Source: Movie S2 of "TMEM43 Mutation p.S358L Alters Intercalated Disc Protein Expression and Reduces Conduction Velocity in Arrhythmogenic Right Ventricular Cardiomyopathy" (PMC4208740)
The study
The authors made stable lines of HL-1 cells (an immortalised mouse atrial cardiomyocyte line) expressing GFP-tagged human TMEM43, either wild-type or the p.S358L variant found in arrhythmogenic right ventricular cardiomyopathy type 5. They compare these with non-transfected HL-1 cells for cell junction proteins and electrical conduction.

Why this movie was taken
It is one of three example movies (control, wild-type, p.S358L) of electrical activation in confluent monolayers; this one is the wild-type TMEM43 line. Monolayers were loaded with the voltage-sensitive dye di-4-ANEPPS, imaged with a CMOS camera at 37°C, and paced at 2.5 Hz (one cycle = 400 ms). Single panel, 100 × 100 pixels, 65 frames: a grey image of the preparation with a coloured overlay, presumably the optical activation signal; no colour key is given. The companion activation maps describe a bipolar pacing electrode on the right; the dark bars at the right edge here are probably it, but no label says so. Frame interval and scale are not stated.

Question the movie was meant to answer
How does electrical activation spread across a paced monolayer of cells expressing wild-type TMEM43, in pattern and speed?

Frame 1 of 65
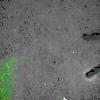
The preparation is a confluent sheet of HL-1 atrial myocytes carrying GFP-tagged wild-type TMEM43, and each paced beat should cross it as a wave of depolarisation. In cardiac myocytes generally, inward current, largely through sodium channels, fires a cell; charge then passes through connexin gap junctions and brings its neighbours to threshold. Conduction speed therefore depends on both excitability and coupling. TMEM43 is a membrane protein known mainly from the nuclear envelope and ER, so any effect on conduction would probably be indirect, through junction proteins or channels. This line tests whether extra normal protein leaves propagation intact, as a reference for p.S358L. Di-4-ANEPPS sits in the plasma membrane and reports voltage summed over patches of the sheet; single cells are not resolved.

At this moment most of the sheet appears electrically quiet, including the cells around the two probable electrode tips, so no new paced beat is visible there. Strong overlay signal is confined to a patch of cells at the border far from the electrodes, patchy and fading toward the interior. That is probably the tail of the previous wave leaving the field, although a single frame cannot exclude activity starting at that edge. The faint scattered signal elsewhere is probably noise.

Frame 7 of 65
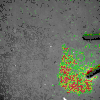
A new paced beat has been captured at the lower electrode and is spreading through the sheet. The last activity at the far border faded without moving inward and the sheet fell quiet, which supports reading it as the previous wave's tail. Two frames ago a patch of cells reaching from the lower tip part of the way toward the upper electrode, about a third of the field height, lit within about one frame. That is faster than the region grew afterward, so the stimulus field probably excited many of these cells directly. Activation then spread as one connected region away from the electrodes and downward, as myocytes at its edge probably recruited neighbours through gap junctions.

The strongest signal now lies toward the outer margin, while cells between the electrodes show weaker signal. The overlay may therefore emphasise the upstroke or recent activation rather than the whole action potential; weaker dye signal there is another possibility. Signal on the electrodes is not membrane voltage and probably reflects motion.

Cells right beside the upper electrode gave only faint scattered signal, and those beyond it remain largely quiet, so spread is asymmetric. Slower local conduction, lower excitability, incomplete recovery or the electrode's field could explain this; the movie cannot yet distinguish them.

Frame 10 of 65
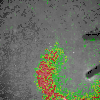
The paced beat has become a travelling wave of depolarisation, with a curved front moving away from the lower electrode into resting myocardial cells. The front advances by about 7–9% of the field width per frame without clear slowing, as expected if each newly fired patch supplies enough gap-junction current to excite the next. Without a frame interval or scale, this cannot be turned into a velocity.

Cells around the lower electrode have already lost their signal, leaving an arc that is strongest near its leading side and fades behind. Because these same cells gave strong signal earlier, weak dye cannot explain the loss; the overlay probably marks the upstroke or recent activation, so the fading is not proof of repolarisation.

Downward, the wave has reached the field border and is leaving. Its upper end has barely climbed toward the upper-electrode side, and cells there stay quiet. Lasting refractoriness, poor excitability or weak coupling could cause this, as could signal below the overlay's threshold.

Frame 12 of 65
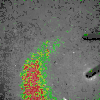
The depolarisation wave keeps moving through the myocytes toward the far border at nearly constant speed. Its front gains roughly 7% of the field width per frame, so sodium current and gap-junction coupling in the newly recruited cells probably still comfortably exceed what is needed to excite their resting neighbours. The trailing edge advances at a similar rate, so each patch gives signal for only about three to four frames, which fits the overlay marking the upstroke or recent activation. The last cells below the pacing electrode have now gone quiet too, leaving one travelling band.

The band's upper limb lags and weakens as it moves, while the lower part stays strong. Cells there may have slower or smaller upstrokes, from partial refractoriness, low excitability or weak coupling, though weaker dye signal would look similar. The limb's free end still barely climbs and does not curl back, so nothing here suggests re-entry.

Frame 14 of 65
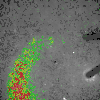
The wave is still propagating and has almost reached the far border, so these myocytes continue to relay the paced beat without block or reversal. The lower front now gains about 6% of the field width per frame, modestly less than the 7–8% nearer the electrodes, and the trailing edge follows. Cells behind it stay quiet, with no new capture at the electrodes.

The upper limb is recruiting as well. Within one frame it gained a broad stretch of cells nearly level with the upper electrode, and most of that signal persists in the next frame even though electrode flicker comes and goes, so it is probably real activation. Because that front is slanted, its true speed across the front is probably lower than that of the main wave. Its tip climbs only slowly, by about 3% of the field height over two frames.

Strong signal has become sparser across the band as the front slows. Smaller or slower upstrokes and weaker coupling in these outer cells could produce both; weaker dye signal near the border would explain the thinning but less easily the slower advance.

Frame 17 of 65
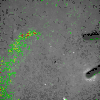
The depolarisation wave has reached the far border and its lower part is now leaving the field, so the paced beat has crossed this part of the sheet without visible block. The trailing edge still moves outward by about 7% of the field width per frame on average, leaving only a weak strip of recently activated cells at the border. The fading there fits completed activation rather than failing conduction.

The upper limb persists and is still recruiting cells. Its free end now climbs more clearly, by roughly 7% of the field height over the interval, and gives stronger signal at its leading side, so these cells are excitable. Allowing for the slant, the limb probably advances more slowly than the lower front did. Weaker coupling, residual refractoriness or the pronounced front curvature could contribute; curved fronts load more resting cells per active cell.

Scattered signal farther up flickers along with that on the electrodes, so it is not evidence of activation. The limb does not turn back.

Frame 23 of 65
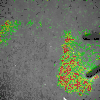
The next paced beat was captured at the electrodes about 16 frames after the first, while the previous wave is still finishing near the far border. If pacing is one-to-one, that interval is one 400 ms cycle, so the slow upper limb takes more than a cycle to finish. The limb climbed further, then moved outward and is now leaving along the upper part of the border. The border patch in the first frame lay lower, on the main path, without such a limb, so the beat before the recording probably lacked one. Quiet cells separate the two waves, so the new beat is not re-entry.

Cells from the lower tip right up to the upper electrode, about half the field height, lit within about one frame, so the stimulus field probably excited many of them directly. The front then moved outward by roughly 5%, then 8%, of the field width per frame.

The strip of cells beside the upper electrode, nearly silent on the first beat, now gives strong signal over about half its area. Fixed electrode artefact or weak dye would look alike on both beats, so these cells have probably changed their response, perhaps having been refractory at the last stimulus. The sheet above the electrode again stays mostly quiet.

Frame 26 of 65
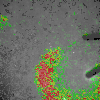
The second paced beat is now a self-propagating wave, relayed from myocyte to myocyte away from the lower electrode. The front gains about 7–8% of the field width per frame, close to the first beat, so excitability and coupling along this path have probably recovered within one cycle. Cells below and behind the lower tip also fired; the wave has reached the lower border and signal there is now fading. Cells between the electrodes have gone quiet, leaving an arc.

The strip of cells near the upper electrode fired but did not pass the beat on: its signal stayed in place, then faded without a front moving outward from it. The signal lasted about four frames, like that of a patch on the main path, so these cells probably had real action potentials. The neighbouring cells farther out fired late on the first beat, only about 10–12 frames earlier, so they may still have been refractory; too little current from a narrow strip is also possible. With the strip quiet, the arc's free end lies lower, and it has not turned back.

The previous wave's remnant has shrunk and shifted upward along the far border, so its late activation clearly overlaps this beat.

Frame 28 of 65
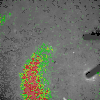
The second beat continues toward the far border, each newly fired patch bringing its resting neighbours to threshold. The lower front advances about 8%, then 7%, of the field width per frame, as on the first beat, so excitability and coupling probably remain sufficient. Cells below and behind the lower electrode have gone quiet, leaving a single band.

The band's free end climbs slightly, then moves outward, with weaker signal than the lower part. Its slanted front shows the same lag as on the first beat, favouring a stable regional property over chance. It does not curl back.

The two beats appear roughly 16 frames apart; with one-to-one pacing, a frame is about 25 ms. Each patch's signal then lasts roughly 100 ms, too long for a single myocyte's upstroke, so the overlay probably includes early action potential or temporal smoothing, correcting the earlier upstroke reading.

The first wave's border remnant has nearly faded without re-entering the sheet.

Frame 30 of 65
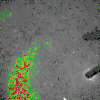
The second beat is nearing the far border, still passed from myocyte to myocyte without block along the lower route. The lower front advances by about 6–7% of the field width per frame, and cells behind it go quiet. It is at the first beat's position about one cycle earlier and has slowed by the same modest amount in these outer cells, so the main path is probably following the pacing one-to-one with a stable local difference in conduction.

Strong signal again thins as the band nears this border. Weaker dye signal or illumination could do this, although slower or smaller upstrokes would fit the slower advance as well.

The upper limb now departs from the first beat. It thins to scattered patches, and the cells nearly level with the upper electrode, which gave clear signal over about a fifth of their area on the first beat, show only a few percent. Its tip flickers without net climb or curling back. These cells fired late last time and may not have recovered, giving local conduction failure; signal below threshold could look the same.

The first wave's border remnant persists as small, slightly higher patches. If these are true activation, that beat's last cells fire roughly one and a half cycles after capture.

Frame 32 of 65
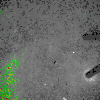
The second beat has crossed to the far border, and its lower part is now leaving the field. The lower front reached the border with strong signal, while cells behind it went quiet as the trailing edge moved outward by about 6%, then 12%, of the field width per frame. The myocytes therefore kept relaying the beat along the main path without visible block.

The upper limb has failed to recruit the cells that carried it on the first beat. It had already thinned to a few percent of that area before the last frame, and is now faint scatter, whereas the first beat's limb was strong and climbing at this stage. Overlay signal dropped across the remaining band in the last frame, but a similar drop accompanied the first beat's exit without abolishing its limb, so a baseline shift is unlikely to explain the loss alone. Refractory cells left by the late first activation would explain it.

The first wave's small remnant is almost gone without re-entering the sheet. No new capture is visible at the electrodes.

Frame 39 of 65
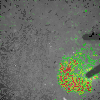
A third paced beat has been captured from a sheet that had fallen fully quiet, so the myocytes near the lower electrode recovered excitability again. The second beat's last border signal disappeared first, leaving no source for re-entry. Capture falls about 16 frames after the previous one, supporting one-to-one pacing near this electrode.

A patch around the lower tip lit first, consistent with direct excitation by the stimulus. The front then moved outward by about 6%, then 8–9%, of the field width, much as in the second beat, and spread downward. Once regenerative, the wave probably depends on sodium current and gap-junction coupling.

The strip beside the upper electrode did not fire this time. It gave only faint scattered signal, as on the first beat, whereas on the second about half of it was strongly lit. The stimulus clearly still captures next to the lower tip, so the strip has probably not recovered from its last response and may follow only every second stimulus. The upper limb farther out did the reverse, firing on the first beat and fading on the second. Local refractoriness could account for both, though subthreshold overlay signal could look the same.

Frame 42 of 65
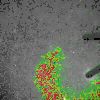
The third beat has become a self-sustaining wave, relayed from myocyte to myocyte away from the lower electrode. Its lower front gains about 7–8% of the field width per frame, close to the earlier beats, so excitability and coupling along this path have probably recovered again. The wave has reached the lower border and is leaving there, while cells between the electrodes have gone quiet without launching a front toward the upper electrode.

The arc's free end climbs by roughly 7% of the field height over the last two frames, with strong signal at its slanted front, so these cells are excitable and are recruiting neighbours. On the second beat the free end dropped over the same stage. The difference comes largely from the start: the strip beside the upper electrode fired then and stayed silent now, so this arc began lower, and both end at nearly the same level. The climb alone therefore does not show better recovery. Cells farther out, where the second beat's limb faded, have had longer to recover and have yet to be reached. The free end does not curl back.

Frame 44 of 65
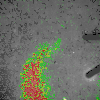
The third beat is still propagating outward, and its upper limb is now recruiting myocytes toward the upper-electrode side as well. The lower front gains about 7% of the field width per frame. Cells behind it go quiet, and those below the lower electrode have almost lost their signal, so sodium current and coupling probably remain sufficient along this route.

The limb's free end climbs about 4% of the field height in each frame, slower than the main front. The climb persists when electrode flicker disappears, which favours real activation over motion. Signal at the tip has weakened, so these cells may have smaller or slower upstrokes, as expected where few active cells must load many resting ones; weak dye signal could look similar.

At this stage the first beat's tip lay at nearly the same level, so the two limbs match, even though this one rose faster from a lower start. That keeps open a two-beat alternation in which the limb's cells conduct on every other stimulus. The tip does not curl back.

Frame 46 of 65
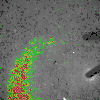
The third beat keeps travelling toward the far border, and the upper limb is recruiting cells along its whole slanted front rather than just at its tip. The lower front gains about 6% of the field width per frame, a little slower than nearer the electrodes, as on the first two beats in the same outer cells. The trailing edge moves out slightly faster, so the band narrows.

The steady climb at the tip has slowed: its highest cells rise only about 2% of the field height and stay near the level of the upper electrode. Cells farther outward catch up to that level instead, leaving a flatter, patchy upper edge with quiet sheet above. These are the cells that lit at this stage of the first beat and failed on the second. Weak coupling or incomplete recovery may be slowing further upward spread, although signal below threshold could hide it. The limb does not curl back.

Strong signal again thins as the band nears the far border. Since the front also slows here on each beat, smaller upstrokes or weaker coupling in the outer cells are as likely as uneven dye signal or illumination.

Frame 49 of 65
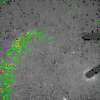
The third beat has crossed to the far border, where its lower part is now leaving, while the upper limb is still recruiting myocytes. The lower front reached the border within one to two frames, and the trailing edge follows at about 6–7% of the field width per frame, so fading there fits completed activation rather than block.

The limb advances outward and climbs another 6% or so of the field height over three frames, with its strongest signal near the slanted front. Upward spread has resumed in cells farther out. Such slow spread would fit weak coupling, incomplete recovery or the load on a curved front. The limb's inner end goes quiet and does not turn back.

At the same stage, the first beat's limb also persisted and climbed, whereas the second's had vanished. The strip beside the upper electrode has done the opposite, firing only on the second beat. Two regions switching in opposite directions would fit local 2:1 responses, and are hard to explain by one baseline shift across the sheet, though three beats cannot establish a lasting rhythm.

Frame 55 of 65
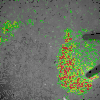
A fourth paced beat was captured about 16 frames after the third, while the third is still activating its last cells near the far border. Myocytes from the lower tip right up to the upper electrode lit within about one frame, probably excited directly by the stimulus. The front then moved outward by roughly 6%, then 8%, of the field width per frame and spread downward, so gap-junction relay is probably taking over.

The strip beside the upper electrode, silent on the third beat, again fired strongly over about half its area, as on the second. It stayed in place without launching a front. Because it answers the second and fourth stimuli but not the first or third, a fixed electrode artefact is unlikely; these cells probably need longer than one cycle to recover.

The third beat's upper limb dimmed, then strengthened again as it climbed along the far border, so its cells were still recruiting neighbours more than one cycle after capture. Quiet sheet separates it from the new beat, arguing against re-entry. Late activation in the first and third beats, but not the second, strengthens alternating local conduction, in the opposite phase to the strip. The limb's reversible dimming shows that overlay threshold also affects how strong it looks.

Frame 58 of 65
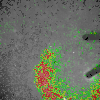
The fourth beat is now a self-propagating wave, relayed from myocyte to myocyte toward the far border. Its front gains about 8% of the field width per frame, much as in earlier beats, so excitability and gap-junction coupling along this path have probably recovered again. Downward, the wave has reached the lower border and is fading there. It also curves beneath the lower electrode, where cells in the near corner still give strong signal.

The strip linking the arc to the upper electrode weakened in place and faded without launching a front, as on the second beat. The cells just outward of it fired late on the third beat and are probably still recovering, which could block the strip's current from spreading; a narrow source supplying too little current is the alternative. As the strip went quiet, the arc's free end dropped, then stayed roughly level, again as on the second beat. The strip's repeat performance supports two-beat alternation, though the limb's later fate is not yet known.

The third beat's remnant has almost vanished without re-entering the sheet.

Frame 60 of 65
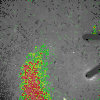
The fourth beat is still passing from myocyte to myocyte toward the far border, now as a single band. Its lower front gains about 8%, then 6%, of the field width per frame, within the range of earlier beats, so inward current and gap-junction coupling probably remain sufficient on this route. Cells below the lower electrode and in the near corner have gone quiet, and the strip toward the upper electrode has disappeared without launching a front.

The band's free end climbed slightly, then shifted outward while its strong signal thinned. The second beat did the same at this stage, whereas the third's free end was climbing steadily, so the match again favours two-beat alternation, probably through incomplete recovery of late-firing cells. However, the first beat's tip also barely climbed at this point yet recruited cells later, so early climb alone does not predict the limb's fate. The tip does not curl back.

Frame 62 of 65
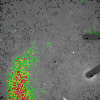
The fourth beat is nearing the far border, still relayed from myocyte to myocyte. Its lower front gains about 6–7% of the field width per frame, slightly slower than nearer the electrodes, as in these outer cells on every earlier beat, so conduction along this route remains secure but not uniform. The trailing edge moves outward faster, by roughly 8–10%, so the band narrows as its rear cells go quiet. Strong signal thins near this border as on earlier beats, which is not by itself a sign of failing excitability.

The upper limb's cells still conduct outward along the slanted front, but its tip rose briefly, then receded as weak signal behind it faded, leaving no net climb. The cells nearly level with the upper electrode show signal over only a few percent of their area. The second beat looked the same two cycles earlier, whereas the first and third had by now lit roughly a fifth of that area. The limb has therefore failed again on the beat in which the strip beside the upper electrode fired, so opposite-phase alternation of the two regions is well supported within these four beats. The tip does not curl back.

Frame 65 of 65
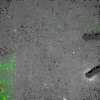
The fourth beat has crossed to the far border, so these myocytes have again relayed a paced beat along the lower route without visible block. The front reached the border within about one frame, and the remaining strip is fading there as recently activated cells complete their signal.

The upper limb did not resume climbing. Its inner, highest cells went quiet while the rest moved outward to the border. At the same stage the first and third beats' limbs were climbing, whereas the second's had faded. Faint scatter higher in the sheet increased in the last frame, so a baseline drop is unlikely to explain this loss. Two-beat alternation is now better supported, probably because late-firing cells remain refractory, although weak signal persists and later firing is unrecorded.

Wild-type TMEM43 cells thus sustain repeatable main-path conduction, taking about 10 frames from capture to border, or roughly 250 ms if pacing is one-to-one. Any effect of TMEM43 itself needs the control and p.S358L movies.

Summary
The HL-1 myocytes relay each paced beat as a depolarisation wave. In cardiac tissue generally, inward current, largely through sodium channels, fires a cell, and gap-junction current brings its neighbours to threshold; in HL-1 clones, conduction velocity was more sensitive to gap-junction block than to sodium-channel block (PMC3938655). Capture at the lower electrode first shows clearly at frames 5, 21, 37 and 53, 16 frames apart. With one-to-one pacing, a frame is about 25 ms. Each wave reached the lower border and crossed to the far border about 10–11 frames (roughly 250–275 ms) after capture, then cells behind it went quiet. The main path therefore recovered within each cycle.

Two other regions alternated in opposite phase. The strip beside the upper electrode fired on beats 2 and 4 and was nearly silent on 1 and 3. The upper limb, farther out, conducted on beats 1 and 3 and failed on 2 and 4 (compare frames 17 and 49 with 1, 33 and 65). On its strong beats, the limb's last cells fired more than one cycle after capture. No re-entry was visible.

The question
The movie answers this partly. The pattern is clear: activation starts near the lower electrode, spreads as a curved front and crosses the main path on every recorded beat (frames 5–16, 21–32, 37–48, 53–64). The front gains about 7–8% of the field width per frame at first and about 6% in the outer third, roughly 20% slower, on all four beats. Spread toward the upper sheet is slower and varies between beats, so conduction is not uniform. Absolute speed cannot be given: no scale is stated, and the 25 ms frame is inferred. With that value, the main front covers about 3 field widths per second, falling to about 2.5. The control movie shows one wave in 86 frames and the p.S358L movie repeats about every 32–33 frames, so frame intervals or capture ratios may differ. Frame counts alone therefore cannot show whether wild-type TMEM43 changes conduction.

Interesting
1. The strip and the limb each answer every second stimulus, in opposite phase (frames 7 and 39 against 23 and 55; 13 and 45 against 29 and 61). In the measured patches, the strip activated over about 86–96% or none of its area, the limb over about 75–78% or 3–14%. Local 2:1 response is likely, and cells that fired late on one beat may block the next. In other cardiac tissue, out-of-phase alternation of action potential duration can favour wavebreak and re-entry (PMC3877395). I am confident of the pattern over four beats, less of the mechanism. Raw voltage traces over many beats, with slower pacing, would test this.

2. On strong beats, the upper limb climbs slowly and outlasts the next capture (frames 17–30, 49–57). Weak coupling, low excitability or front curvature could explain it. The delay is moderately certain, its cause unknown. Moving the electrode, mapping upstroke speed, and staining connexins and cell density there would help separate these.

3. When the strip fires, it launches no front outward (frames 21–26, 53–58). Its signal lasts about four frames, as on the main path, and it alternates, so a fixed electrode artefact is unlikely. Refractory neighbours or too little current are the main options. Reversing polarity, varying stimulus strength and pacing more slowly would separate them.

